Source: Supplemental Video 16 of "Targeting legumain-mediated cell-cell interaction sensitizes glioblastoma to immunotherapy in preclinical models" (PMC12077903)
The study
The authors ask what the protease LGMN, found in tumour-associated macrophages, does in macrophages and in glioblastoma cells, using cultured cells, mouse tumours and patient single-cell RNA data.

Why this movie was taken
It belongs to a set of four (Videos 16-19) of mouse Raw264.7 macrophages, comparing LGMN recombinant protein given with or without the STAT3 inhibitor WP1066 or the GSK3β inhibitor AR-A014418. The caption does not name this movie's condition; by its order it is probably the untreated control, but this is unsure. Cells in 96-well plates were imaged in an Incucyte, one image every 15 min for 24 h; the file has 91 frames, with no printed clock or scale bar. It is a single grey panel. No fluorescent marker is described. The coloured circles and lines appear to be the TrackMate software overlay (detected objects and their tracks), not a stain; the colour code is not explained.

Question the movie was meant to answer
How do the macrophages move over time in this condition, and how fast, for comparison with the other three?

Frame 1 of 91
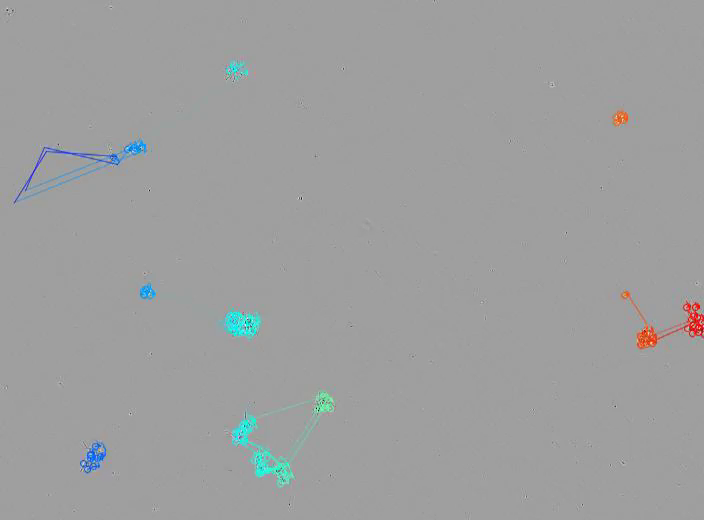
Raw264.7 cells are mouse macrophages that adhere to the culture plastic and crawl by pushing out actin-rich ruffles, gripping through integrins and pulling up the rear with myosin. Without a chemical gradient, macrophages usually wander and probe locally rather than migrate in one direction. LGMN is a cysteine protease best known from lysosomes, but it can also be secreted. The four-movie set asks whether recombinant LGMN changes macrophage movement, and whether blocking STAT3, a transcription factor, or GSK3β, a kinase that also influences adhesion and microtubules, alters that effect. This well is probably the untreated baseline, though the caption does not confirm it.

At the start the macrophages are very sparse: about ten separate tracked sites, with wide bare plastic between them, so crowding should hardly limit movement. Each site carries several overlapping detection circles, which could mean a small cluster of cells or one textured cell detected repeatedly; the overlay hides too much of the cell bodies to judge their spreading or polarity. The long straight lines joining distant sites are already drawn in this first image, so they cannot record migration seen so far, and some probably link different cells. Speed and direction must come from later frames.

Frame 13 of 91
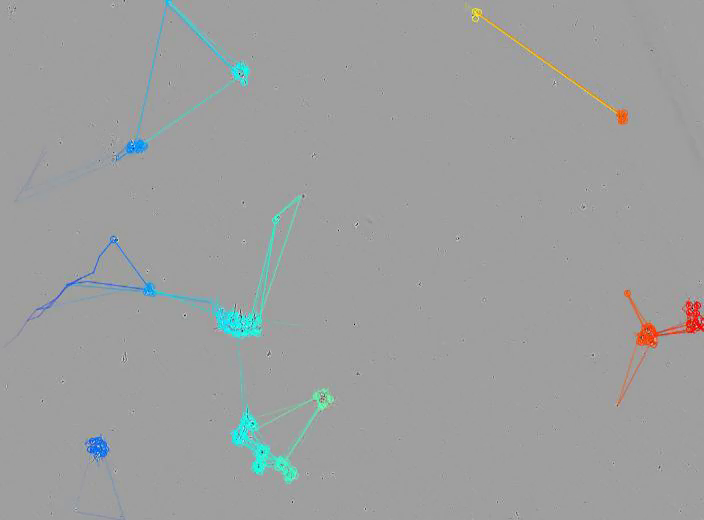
Over roughly the first three hours the macrophages mostly stay anchored and rework their shape and contacts locally. Nearly every tracked site remains within about its own width of where it began. The central group gradually extends sideways toward its nearest neighbour on the left while keeping its far edge in place, whereas the lower-left group draws in from an elongated patch to a rounder one. Probably actin-driven protrusion spreads the first, and myosin contraction or cells closing up on each other compacts the second, but the overlay hides the cell edges. Such shuffling without net travel fits macrophages probing without a gradient.

The groups do not travel along the growing web of long lines. Several lines fade in before any object is detected at their far end, so the display probably includes future links. One set, from the upper-left group, is reached only when a loose, textured body drifts past: it is seen in two successive images about an hour in, several small-group widths apart, and is then gone. Such a jump in 15 minutes is much more likely to be floating material than a crawling cell. Many finer particles also change position between images, so links to drifting debris would inflate measured speeds.

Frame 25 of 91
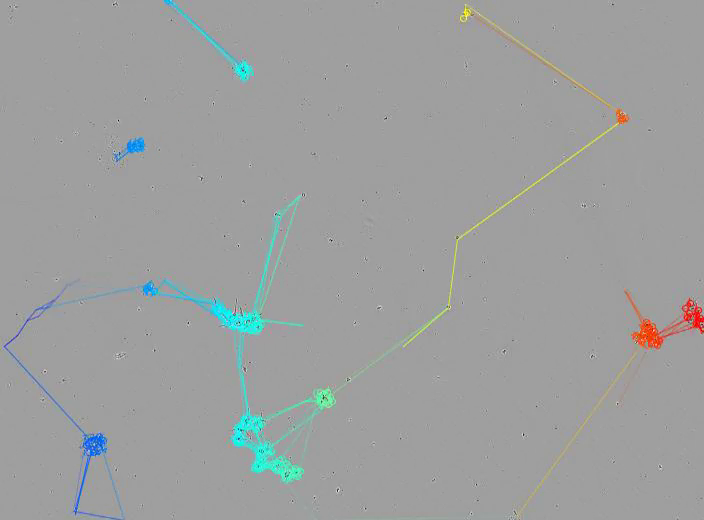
Between about three and six hours, the macrophages keep holding their ground, and some groups begin to occupy more plastic. The central group fills in the arm it had begun toward its left neighbour while its far edge hardly shifts, as if repeated protrusion and adhesion were consolidating there. The rightmost-but-one group becomes about half as large again, and the lower chain lengthens slightly at its far end. Local spreading, or a few added cells, would explain this better than directed migration.

One object behaves differently. Starting above the central group's left neighbour, it moves steadily down and away, covering several group widths in about two and a half hours before reaching the field's edge, roughly one width of that neighbour per 15-minute image. Here the track follows a real displacement. A crawling macrophage could do this, but the object is no bigger than a single detection circle, and in some images it is marked twice side by side, so a loosely attached cell or fragments carried by fluid fit at least as well. Elsewhere, brief detections on bare plastic are joined by distant jumps, probably debris, so average track speed would overstate crawling.

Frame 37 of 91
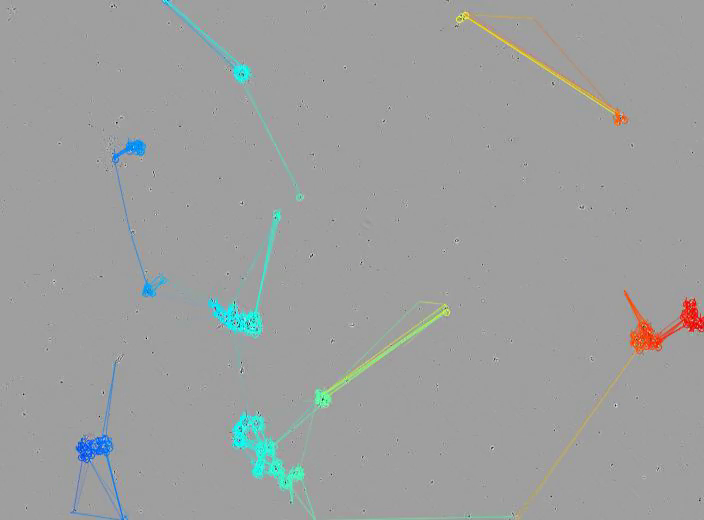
Between about six and nine hours the macrophages still show little net travel, but the lower-left group reopens. Its compact, rounded patch first broadens sideways, then resolves into two lobes side by side, without its overall position shifting far. Two cells that had been pressed together could be spreading apart again, each pulling on its own adhesions. A division is also possible, since dividing cells round up and separate, but the slow broadening over hours fits respreading at least as well, and the overlay hides any mitotic figure. The lower chain near the centre also loosens slightly, with gaps between its members becoming clearer, while the central group holds its position and keeps the arm it had built.

The distant links are mostly rewired rather than travelled. One new line from the lower-left group ends on a speck that was already lying there, unmoved, so tracker linking to debris, not a migrating macrophage, probably explains it. Local remodelling remains the main cell behaviour.

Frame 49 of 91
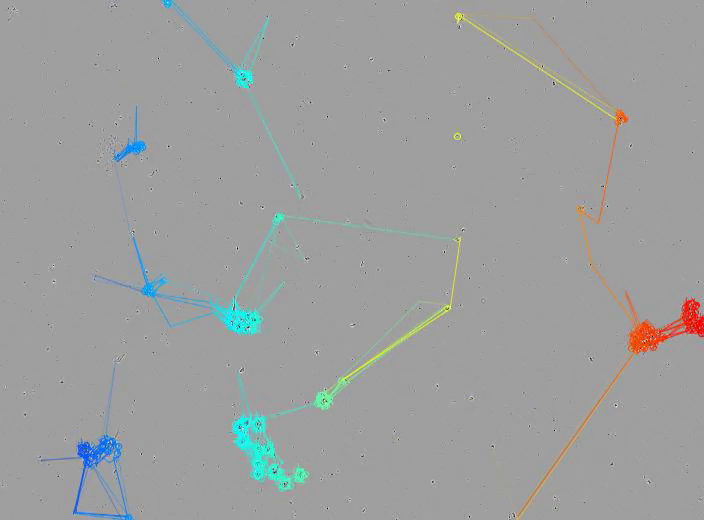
Between about nine and twelve hours the macrophages still hold their sites, but the central group gives up the arm it had built toward its left neighbour. The arm persists for most of the interval, then its detections vanish within the last half hour or so, leaving a compact patch whose far edge has barely moved. Slow extension followed by abrupt loss fits release of adhesions and myosin-driven retraction, though dropped detections could look similar. The arm was therefore probably a long-lived probe rather than the start of migration, which weakens my earlier idea of consolidation.

The rightmost-but-one group becomes rounder in outline by filling the notches between its lobes, and its detected area grows by about a third. This is expansion, not the contraction of a cell rounding up; spreading or extra cells could supply it. The lower chain now resolves into distinct, roughly round bodies spaced along the same path, probably single cells or small clumps loosening their contacts without dispersing. The lower-left lobes remain touching as the right one broadens, so respreading and division are still unresolved.

New distant lines appear while the groups they join stay put, so they probably remain linking errors rather than crawling.

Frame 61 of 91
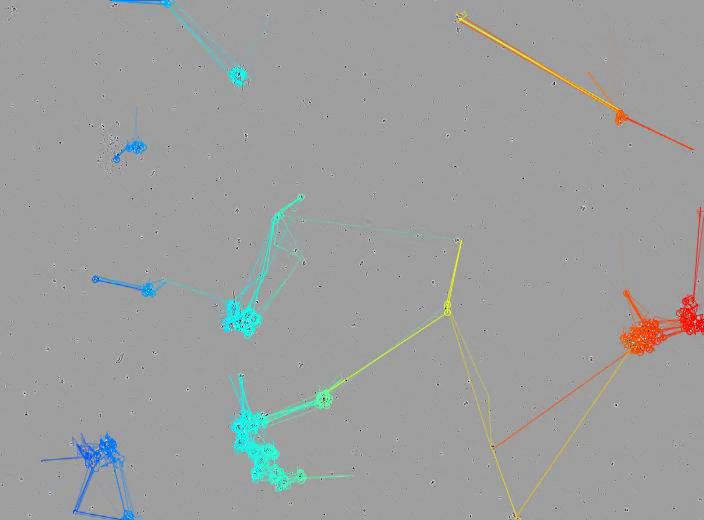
Between about twelve and fifteen hours the macrophages keep reshaping in place while some groups go on enlarging. The central group, compact after losing its arm, opens within the first hour or so into an upper-left lobe and a broader right part, and holds that form on the same site with little change in area. Neighbouring cells have probably loosened their contacts and spread. Raw264.7 cells can divide within a day in culture, so division could contribute, but the overlay hides any mitotic rounding or new daughters.

The rightmost-but-one group enlarges by about another third, mainly pushing its margin away from its neighbour at the field edge. The lower chain does something else: its distinct bodies draw back together, so its loosening was reversible rather than a start of dispersal. The lower-left pair keeps its overall width, but the left lobe becomes ragged and thinly detected, leaving respreading versus division unresolved.

Reversible contacts in some groups and steady widening in another both occur with little net travel. Most new lines again join stationary groups to specks, so they probably say little about crawling speed.

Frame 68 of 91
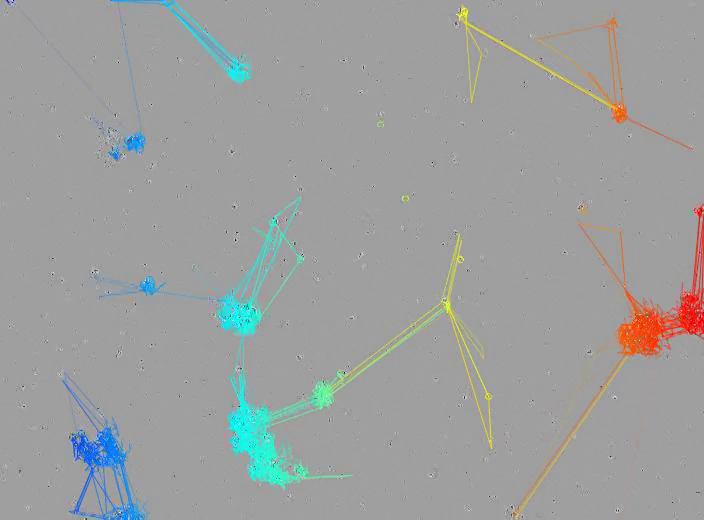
Between about fifteen and seventeen hours, the macrophage groups start to expand quickly over the surrounding plastic. The two right-hand groups together cover about half as much area again in under two hours, the lower chain grows by roughly a fifth or more, and the lower-left group fills out around its two lobes. A further group swells from the field's lower edge, beneath the lower-left one, where only a small site had been detected. An increase this fast is unlikely to come from division alone. Flattening and outward spreading of existing cells, cells entering from beyond the edge, and more detections per cell probably combine.

Short track segments multiply within and around nearly every group and form a fringe that itself enlarges the apparent outlines. They could reflect busier ruffling or cells trading places, but repeated detections switching between parts of textured cells would look the same. The central group keeps its two lobes; the notch between them blurs only in the last image, which is slightly softer than its neighbours, so true closing is uncertain. In that last step, distant groups and many specks shift together in one direction, so this small displacement is probably field movement rather than crawling.

New lines join the central group to the lower chain, yet the plastic between them stays largely bare. This supports linking through specks rather than a cellular bridge.

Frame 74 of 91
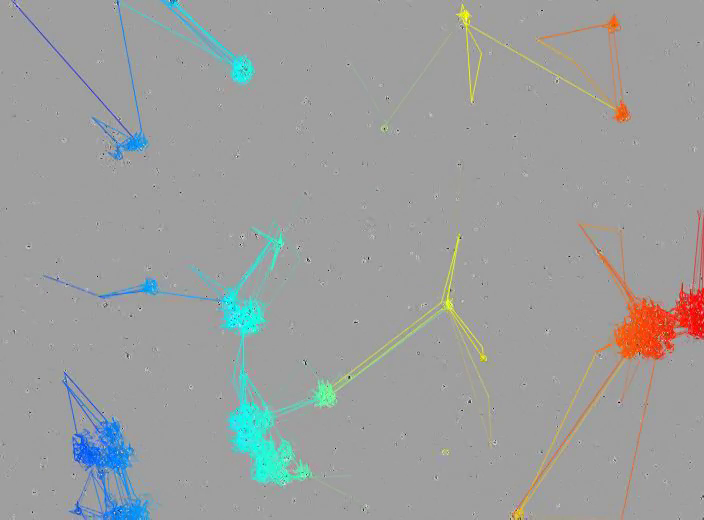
Between about seventeen and eighteen and a half hours, the macrophage groups keep their centres but carry on expanding. The rightmost-but-one group grows by more than a third and spreads on several sides, including toward its neighbour at the field edge, so the gap between them narrows until their outlines nearly meet. It had earlier widened mainly away from that neighbour, so its advance is now broad rather than one-sided. Actin-driven spreading or added cells from division could close the gap, but denser tracks also contribute to the outline.

The group at the lower edge widens along that edge. Because it is cut off by the field, cells entering from outside could account for part of this. The lower-left lobes blur together further, with respreading versus division still unresolved; the lower chain stays one near-continuous mass and thickens. The central group differs: it gains no clear area and shows a small upper-left lobe beside a rounder body, probably cells loosening and remaking contacts while holding their adhesions.

Older long lines fade and new ones end on specks while the groups stay put, so they still do not measure crawling.

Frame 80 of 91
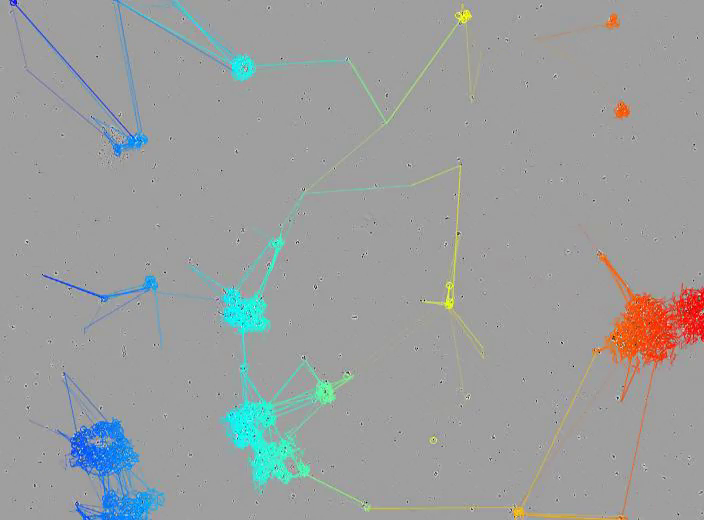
The macrophages keep expanding and rearranging around their sites between about eighteen and a half and twenty hours. The lower-left group's two lobes join along their top and bottom within the first hour, enclosing a small gap that then narrows, while the group's footprint increases by about 15%. Neighbouring cells are probably spreading along one another and remaking contacts. Rejoining favours reversible respreading for the earlier split, but does not exclude division. The ring could also arise if the tracker detects mainly the textured rim of a flat cluster.

The rightmost-but-one group expands by about a third in this hour and a half, much of it away from its edge neighbour, while staying nearly in contact with it, so protrusion on one side need not cost adhesion on the other. The lower chain thickens and develops a short bulge toward its right-hand neighbour, whereas the central group keeps its two-part form and most of its outline. Expansion is therefore uneven between groups in the same medium.

The long connection from that right-hand neighbour of the chain fades while the sites at both ends stay put, again pointing to tracker linkage rather than crawling.

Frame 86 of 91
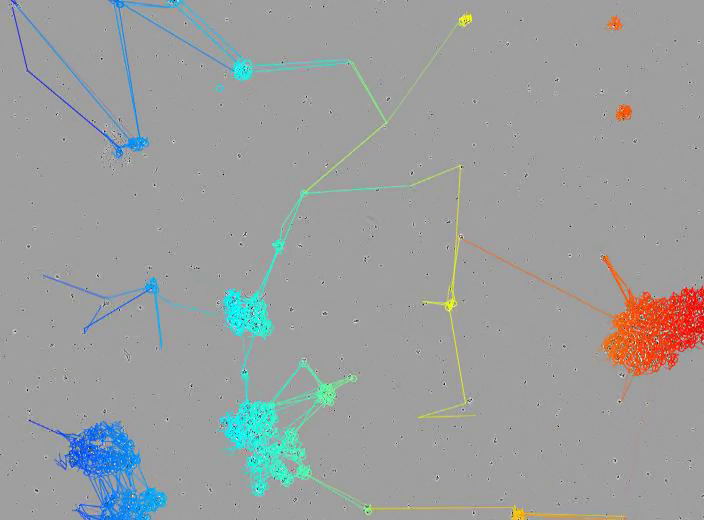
The macrophages close contact on one side of the field and push out separate lobes on the other. Between about twenty and twenty-one and a half hours, the rightmost-but-one group closes its remaining gap with the edge neighbour within the first three-quarters of an hour, so the two now read as one continuous band. Both groups probably spread actin-rich edges until they met; extra cells from division could contribute, and dense detections may hide a thin border.

The lower chain's far end resolves into rounded lobes with notches between them, one of them extending downward onto bare plastic and ending in a round tip. The chain's total footprint rises by about 15% meanwhile, so cells there loosen their contacts as the group expands, not as it shrinks or scatters. The central group keeps its site but becomes blockier, with a shallow notch along its top. The lower-left ring's central gap stays mostly filled, which neither proves nor excludes division.

Isolated sites and groups share a small common shift, probably field movement. The rightmost-but-one group's new line reaches a speck that was already there, so it probably shows linking rather than crawling.

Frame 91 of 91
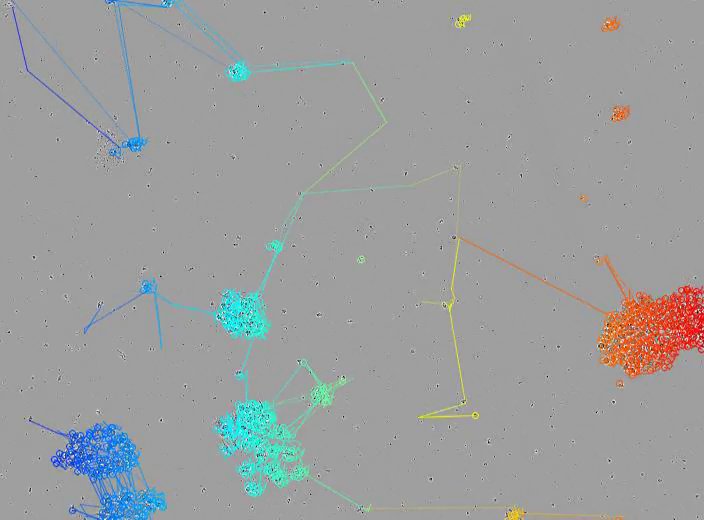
The macrophages finish on the sites where they began, but the main groups now cover far more plastic. From first to last image, the detected area of the two joined right-hand groups rises about eightfold, the lower-left group about tenfold, the lower chain nearly fourfold and the central group about two and a half times, while most small isolated sites change little. The right-hand pair's free margin has advanced by more than its own starting group width, so this is real outward spread and not only denser detection. An eightfold rise would need three full rounds of division within 22.5 h, so division alone probably does not explain it; spreading, incoming cells and fragmented detection of textured cells probably contribute, and no division is resolved.

Over the last hour or so the rise slows. The lower-left group fills the small gap beneath its upper rim, chiefly in the final image, probably as cells spread inward. The lower chain's far end keeps its rounded lobes, and its lowest body becomes nearly separate.

The track web thins as the movie runs out of later frames, which supports my reading that it includes future links. In the final step, isolated sites and groups shift together, probably field movement.

Overall, this well shows expanding groups with little net travel. A reliable speed would need tracks cleared of debris links and field shifts.

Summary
Raw264.7 macrophages grip plastic through integrins, push actin-rich edges outward and retract with myosin; that machinery is known from other work and is not visible here. In this probable control well, about ten sparse sites kept their positions for 22.5 h, while the main groups expanded around them. From 0 to 9 h, groups reshaped locally: the central one built an arm and the lower-left one split into two lobes. Near 12 h the central arm disappeared. The rightmost-but-one group was already enlarging, and from about 15.5 h most large groups expanded faster. A further group emerged at the lower edge near 16 h, and by about 20.5 h the two right-hand groups had merged.

By the end, detected area had risen about eightfold in the right-hand pair, tenfold in the lower-left group, nearly fourfold in the lower chain and two-and-a-half-fold in the central group. The advance of the outer margins shows real spread over plastic. Division, flattening and incoming cells probably contribute. Fringes of short tracks and repeated detections inflate the numbers, and specks on bare plastic become about ten times as numerous, so more debris or sharper contrast may also add detections.

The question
The movie answers this partly. How they move is fairly clear: the groups probe, reshape and expand outward with little net travel, since the same sites are recognisable in frames 1, 37, 61, 80 and 91. One small object travelled several group widths between frames 13 and 23, but it could be a crawling cell or drifting material.

How fast is not answered. There is no scale bar, the overlay hides individual cells, and many long links join stationary groups to specks. The whole field also jumps between images, at times by about a third of a small site's width or more. Mean track speed would probably be too high. Short tracks inside groups may be identity swaps.

The condition is unconfirmed. Legumain has been reported to increase the migration of human monocytes (PMC6539540), but this well alone cannot test that. Videos 17-19 show the same pattern of fixed sites with expanding groups: total detected area rises about three- to sixfold in all four, from different starting densities. These single fields therefore do not show an LGMN, STAT3 or GSK3β effect.

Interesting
First, growth is uneven. The right-hand, lower-left and lower-chain groups enlarge greatly, while most small isolated sites stay small (frames 1 and 91). Contact or local density may favour survival or division, or the small sites may be debris. Confidence is moderate for the difference, low for the cause. A nuclear reporter with EdU and a viability dye, at several seeding densities, would test it.

Second, expansion quickens at about 15 to 18 h in all four movies. A shared plate event, such as a change in focus or medium, or cells recovering from plating together could cause this. Confidence is moderate for the timing, low for the cause. Nuclear counts and raw focus records would separate these.

Third, a halo of fine specks gathers beside the upper-left site from about frame 10 and is densest at frame 91. It could be fragments of a dying cell or trapped debris that these macrophages have not cleared. Confidence is moderate for the halo, low for its source. Annexin V and a pH-sensitive engulfment dye would distinguish these.

Fourth, groups loosen and re-pack without scattering, as the lower chain does between frames 37 and 91. Cell-cell adhesion, or division keeping daughters together, could hold them. Confidence is moderate for the reversibility, low for the mechanism. Unlabelled raw images with membrane and nuclear markers, plus integrin or myosin inhibition, would test it.

